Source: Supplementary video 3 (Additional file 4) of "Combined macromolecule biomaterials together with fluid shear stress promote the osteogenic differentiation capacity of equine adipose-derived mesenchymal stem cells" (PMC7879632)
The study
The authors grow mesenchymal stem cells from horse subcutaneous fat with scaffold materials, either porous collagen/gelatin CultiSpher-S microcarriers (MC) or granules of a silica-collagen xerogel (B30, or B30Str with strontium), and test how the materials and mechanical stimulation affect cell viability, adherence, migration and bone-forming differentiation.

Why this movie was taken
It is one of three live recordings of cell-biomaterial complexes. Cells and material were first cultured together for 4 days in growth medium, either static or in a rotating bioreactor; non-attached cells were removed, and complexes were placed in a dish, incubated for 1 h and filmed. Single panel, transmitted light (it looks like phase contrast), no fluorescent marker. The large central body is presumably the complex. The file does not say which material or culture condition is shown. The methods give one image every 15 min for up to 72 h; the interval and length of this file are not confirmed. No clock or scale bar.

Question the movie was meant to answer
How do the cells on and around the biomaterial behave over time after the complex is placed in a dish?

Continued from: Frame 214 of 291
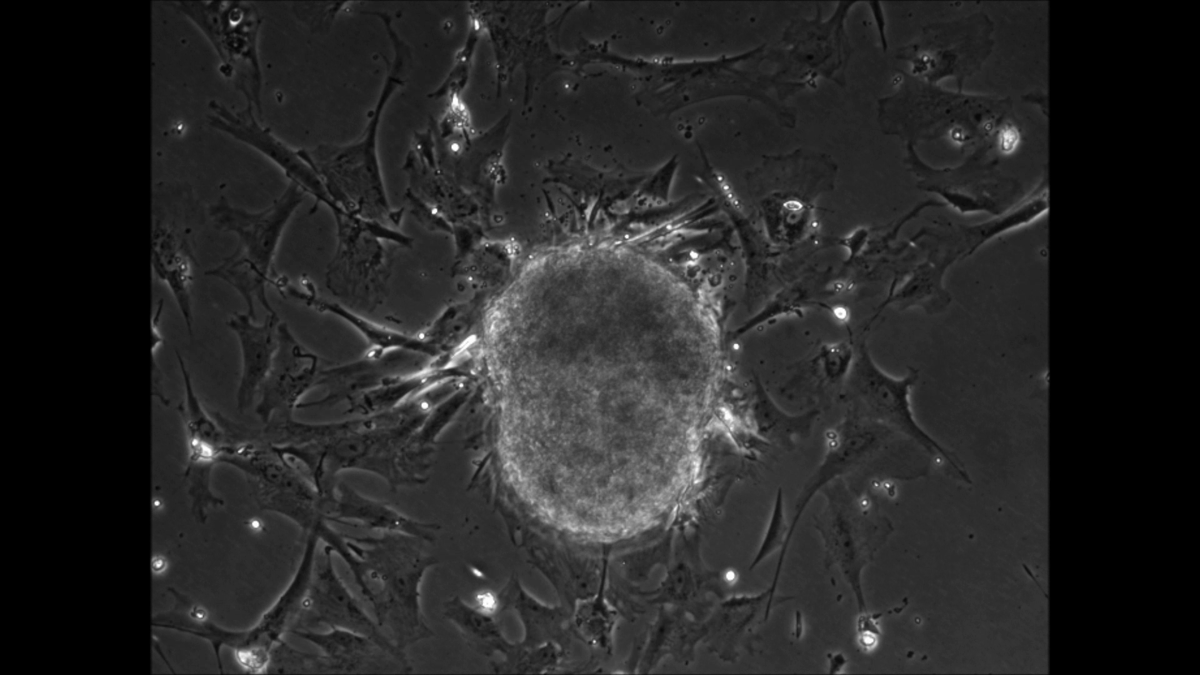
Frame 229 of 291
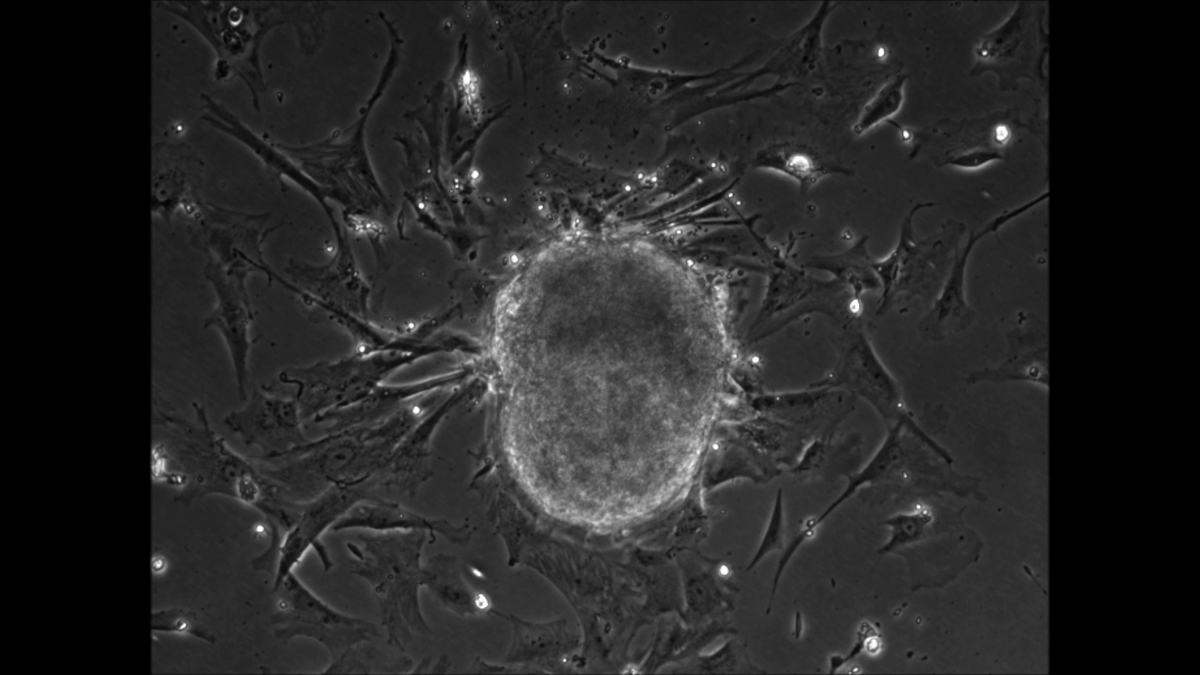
The stem cells are releasing some links to the scaffold while still spreading from it. At the upper left shoulder, a neighbouring cell's attachment lets go early, and a smooth dome briefly appears on the margin. Another dome swells at the crown and is gone a few frames later. Both are roughly cell-sized, so they are probably cells recoiling and rounding as tension drops, though large blebs are possible.

On the right flank, the bright clump flattens into broad cells on the dish, another departure. Below the scaffold, the granular cell loses its strand and is no longer distinct among spread cells.

Farther right, a cell moves outward as a broad fan, leaving one refractile body behind but apparently collecting smaller granules. At upper right, a spread cell contracts sharply, then becomes a spindle nearer the scaffold.

In the upper right outgrowth, the broad cell draws in around the bright body and both move upward together. Carried remains are the likelier reading, since the body and the cell's nucleus were separate before, but its own thick body cannot be excluded.

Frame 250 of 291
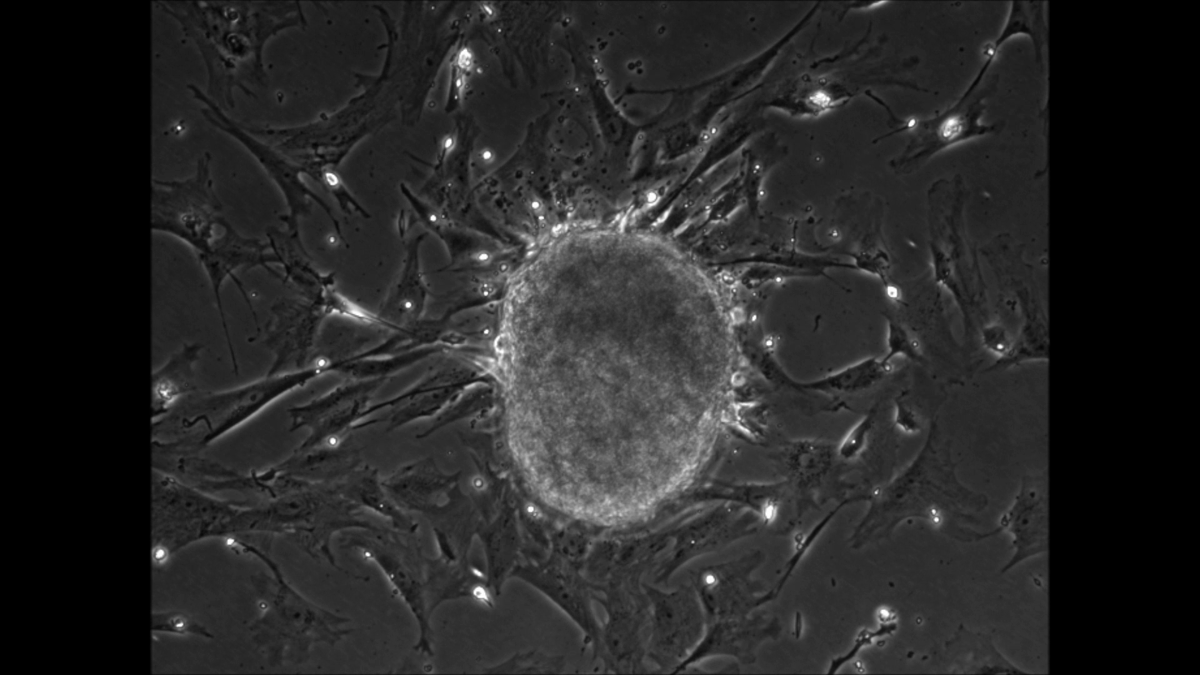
The stem cells are opening a gap beside the right flank as tension outlasts their adhesions. The sheet linking scaffold to outer cells thins, holes appear on either side of a narrowing bridge, and the bridging cell then lets go and recoils outward. The gap becomes rounded and is bordered by taut, inward-curved cell edges, as expected when actomyosin pulls between a few remaining anchors. A long tail from the outer border persists, then vanishes late, probably by rapid rear retraction.

Above the left flank, a slender dark process breaks into bright blebs and by the next image has condensed into a refractile sphere. It neither divides nor respreads, and it later shifts along with a neighbouring cell. Death of a thin cell or collapse of a torn-off process would both fit, so this is another source of the bodies that cells carry.

At upper right, the cell with the bright body stretches back toward the scaffold, stalls, then moves outward again with the body. Farther right, a narrow cell takes up a neighbouring refractile body and carries it inward, further evidence for passive transport.

At the crown, a bright, crowded ridge spreads into radiating processes, so outgrowth continues there while the right flank loosens.

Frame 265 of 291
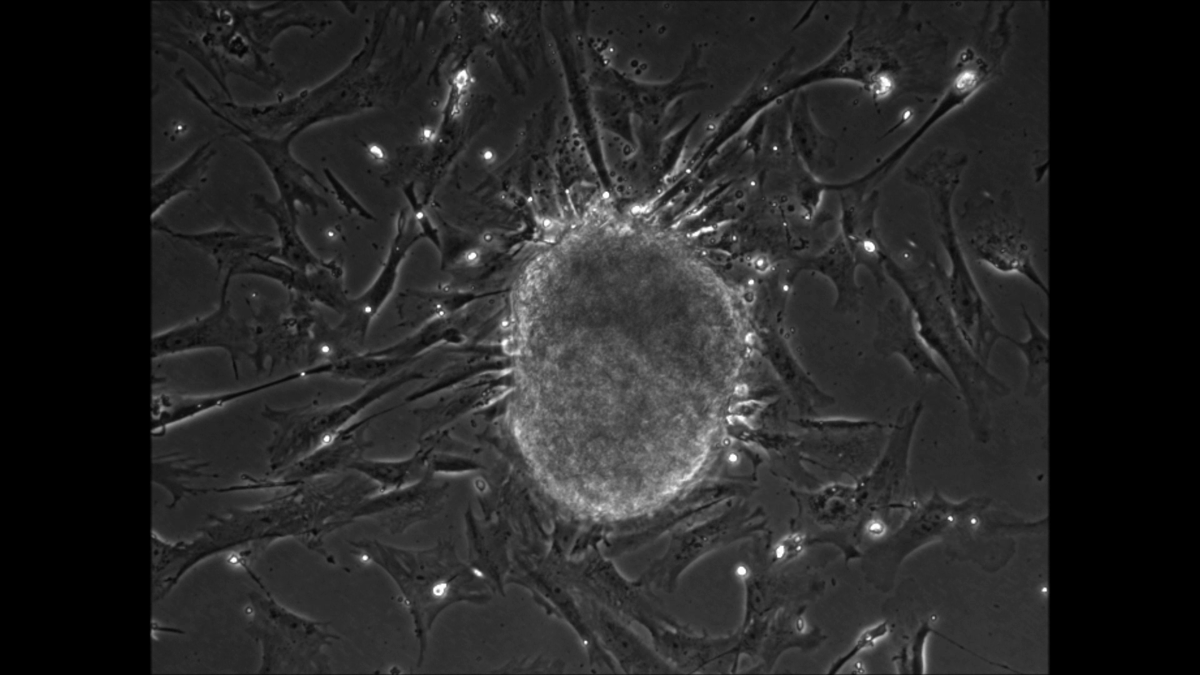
The stem cells are loosening the tensed border of the gap beside the right flank without closing it. The outer border opens early as a cell there narrows into a spindle. From the upper border a small protrusion then appears and broadens into a lamella over the bare dish, probably because protrusion resumes once local tension drops. Meanwhile the spindle along the lower border slides down away from the gap. The bare area ends no smaller than it began and opens downward, so the ring is lost rather than healed.

Just above, a cell in the upper right outgrowth briefly curls into a hook, then flattens and moves off, consistent with partial detachment and regripping. The cell with the bright body stretches into a long arc reaching back to the outgrowth. The refractile cell farther out also draws out a long process that finally appears to meet cells above the gap.

On the left, the bright taut bundle slackens early and that margin rounds. The scaffold shifts slightly toward its right flank and its crown, which peaks where cells remain stretched, fitting traction now weighted upward and outward, though tilting remains possible.

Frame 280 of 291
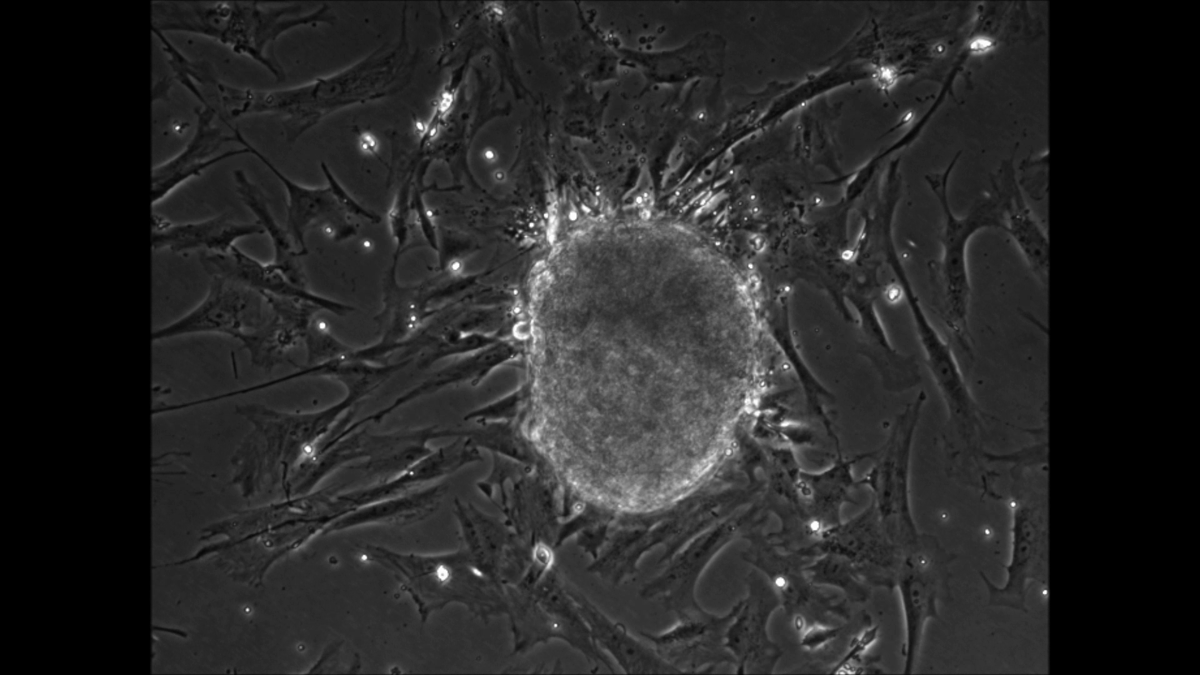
The stem cells are rearranging their traction again, and the scaffold loses its pointed crown while shifting a little farther right. The crown flattens early, while the long upright process above it is still present; that process disappears later. Its release therefore cannot explain the flattening alone, and several weaker attachments probably yielded first. Bright cells then bunch at the upper left shoulder, so the crown stays anchored by new contacts.

On the left flank, a smooth round dome enlarges and persists as the scaffold moves away from the stretched cells there. It outlasts earlier domes, which favours a rounded cell over a brief bleb, but does not prove it.

Beside the right flank, a flat cell narrows into a spindle lying along the inner side of the gap, while cells from its upper and outer borders edge in without closing it. A refractile body appears to travel rapidly past the upright cell to the long cell above, possibly handed between them. At lower right, a broad cell collapses into a narrow crescent, while the far refractile cell advances outward with its long tail still extended.

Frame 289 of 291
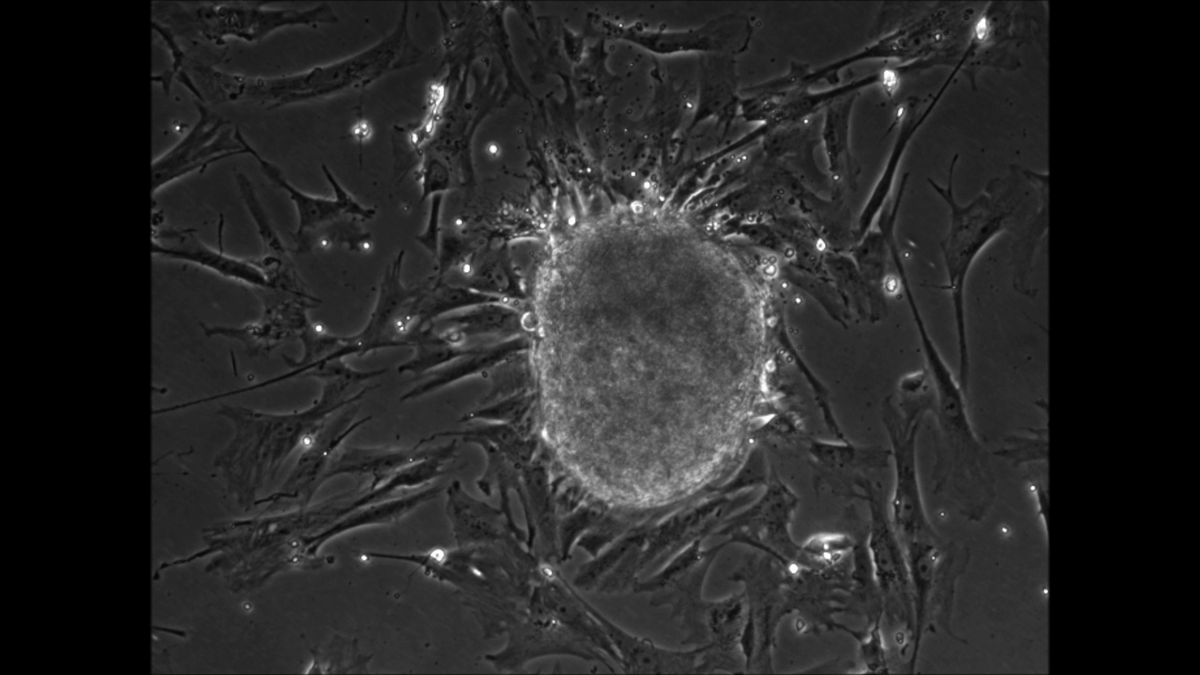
The stem cells are losing an attached sector at the lower right flank, while outgrowth elsewhere stays firmly anchored. The branched cells there part first, leaving bare dish bordered by a taut, bright curved edge. That edge then collapses into a compact refractile ring, which flattens into a low, bright bar by the end. Adhesions probably failed under actomyosin tension, so a stretched cell recoiled and rounded. The taut edge beforehand makes this likelier than mitotic rounding, and no daughter cells appear.

At the upper left shoulder, bunched cells splay early into radiating processes, and the crown rises slightly again. Below the scaffold to the left, a refractile ring-shaped body loses its height early, probably a rounded cell respreading. The left-flank dome still persists, further favouring a cell over a bleb.

A small dark body appears suddenly beside the upright cell on the right and settles at its tip; it may be a loose cell or fragment. Near the end of the recording, the scaffold still has cells gripping most of its edge.

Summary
Horse fat-derived stem cells use the scaffold as an anchorage and source of outgrowth, pulling on it and the dish through what are probably shared actomyosin and adhesion systems. Each image is shown three times, so the 291 frames hold 97 images: about 24 h if they were 15 min apart. The film appears to continue Additional file 3 directly, starting roughly 21 h after that film began. At frame 1, cells already fan out mainly above and at both sides. By frame 37 (3 h into this file), outgrowth covers nearly the whole perimeter. By frame 73 (6 h), cells detach and migrate away, and by frame 130 (11 h) flat, polarised cells occupy much of the surrounding dish. Movement is exploratory: some cells double back or reverse, and long tails shorten or tear. From frame 184 (15 h), taut cell edges form and yield repeatedly. A gap opens beside the right flank around frame 250 (21 h) and stays open as its border loosens, and an attached sector at lower right fails by frame 289 (24 h). The scaffold meanwhile shifts rightward but keeps cells around most of its edge.

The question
The movie answers partly. Cells stay adherent to the complex, spread onto the dish and migrate for the whole recording, while others remain at the margin. Frames 1, 130 and 289 show this most clearly: the share of dish showing cell texture rises about 2.5-fold without the scaffold margin being stripped. Additional file 3 starts with almost no spread cells around the same particle, so emigration from it supplies much of the outgrowth. I found no clear division, though one could be missed in crowded areas. Most visible cells look spread and motile; viability was not measured, and a few blebbed and condensed as dying cells do. The movie cannot measure proliferation, show cells inside the particle, test differentiation, or compare materials and culture conditions.

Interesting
1. The scaffold moves by about a third of its width between frames 1 and 289, mostly after frame 109, while specks on the dish stay fixed, ruling out stage drift. Its upper, middle and lower texture shift together, which argues against much rolling. Cells probably drag it; I am confident of the movement, less of the cause. Traction microscopy, myosin inhibition and cell-free particles would test this.

2. Cells repeatedly carry refractile bodies, and one body loses its halo beneath a crawling cell (frames 106–114). Passive carriage seems likely in several cases; uptake is unproven. It would matter here, because engulfing dying cells impairs bone-forming differentiation of bone-marrow stromal cells (PMC10349065). Viability dyes, membrane labels and confocal imaging could distinguish surface carriage, engulfment and a cell's own thick body.

3. Tails tear repeatedly and leave fixed dark strips (frames 49–54, 121–132 and 145–156), suggesting that adhesions outlast membrane. One old piece balls up into a refractile sphere (frames 52–57), so some carried bodies are fragments rather than dead cells. One cell took nearly the same path as another, but guidance by leftovers is a guess. Membrane, nuclear and integrin labels would test tearing and fragment origin; tracking cells on washed, previously crossed dishes would test guidance.

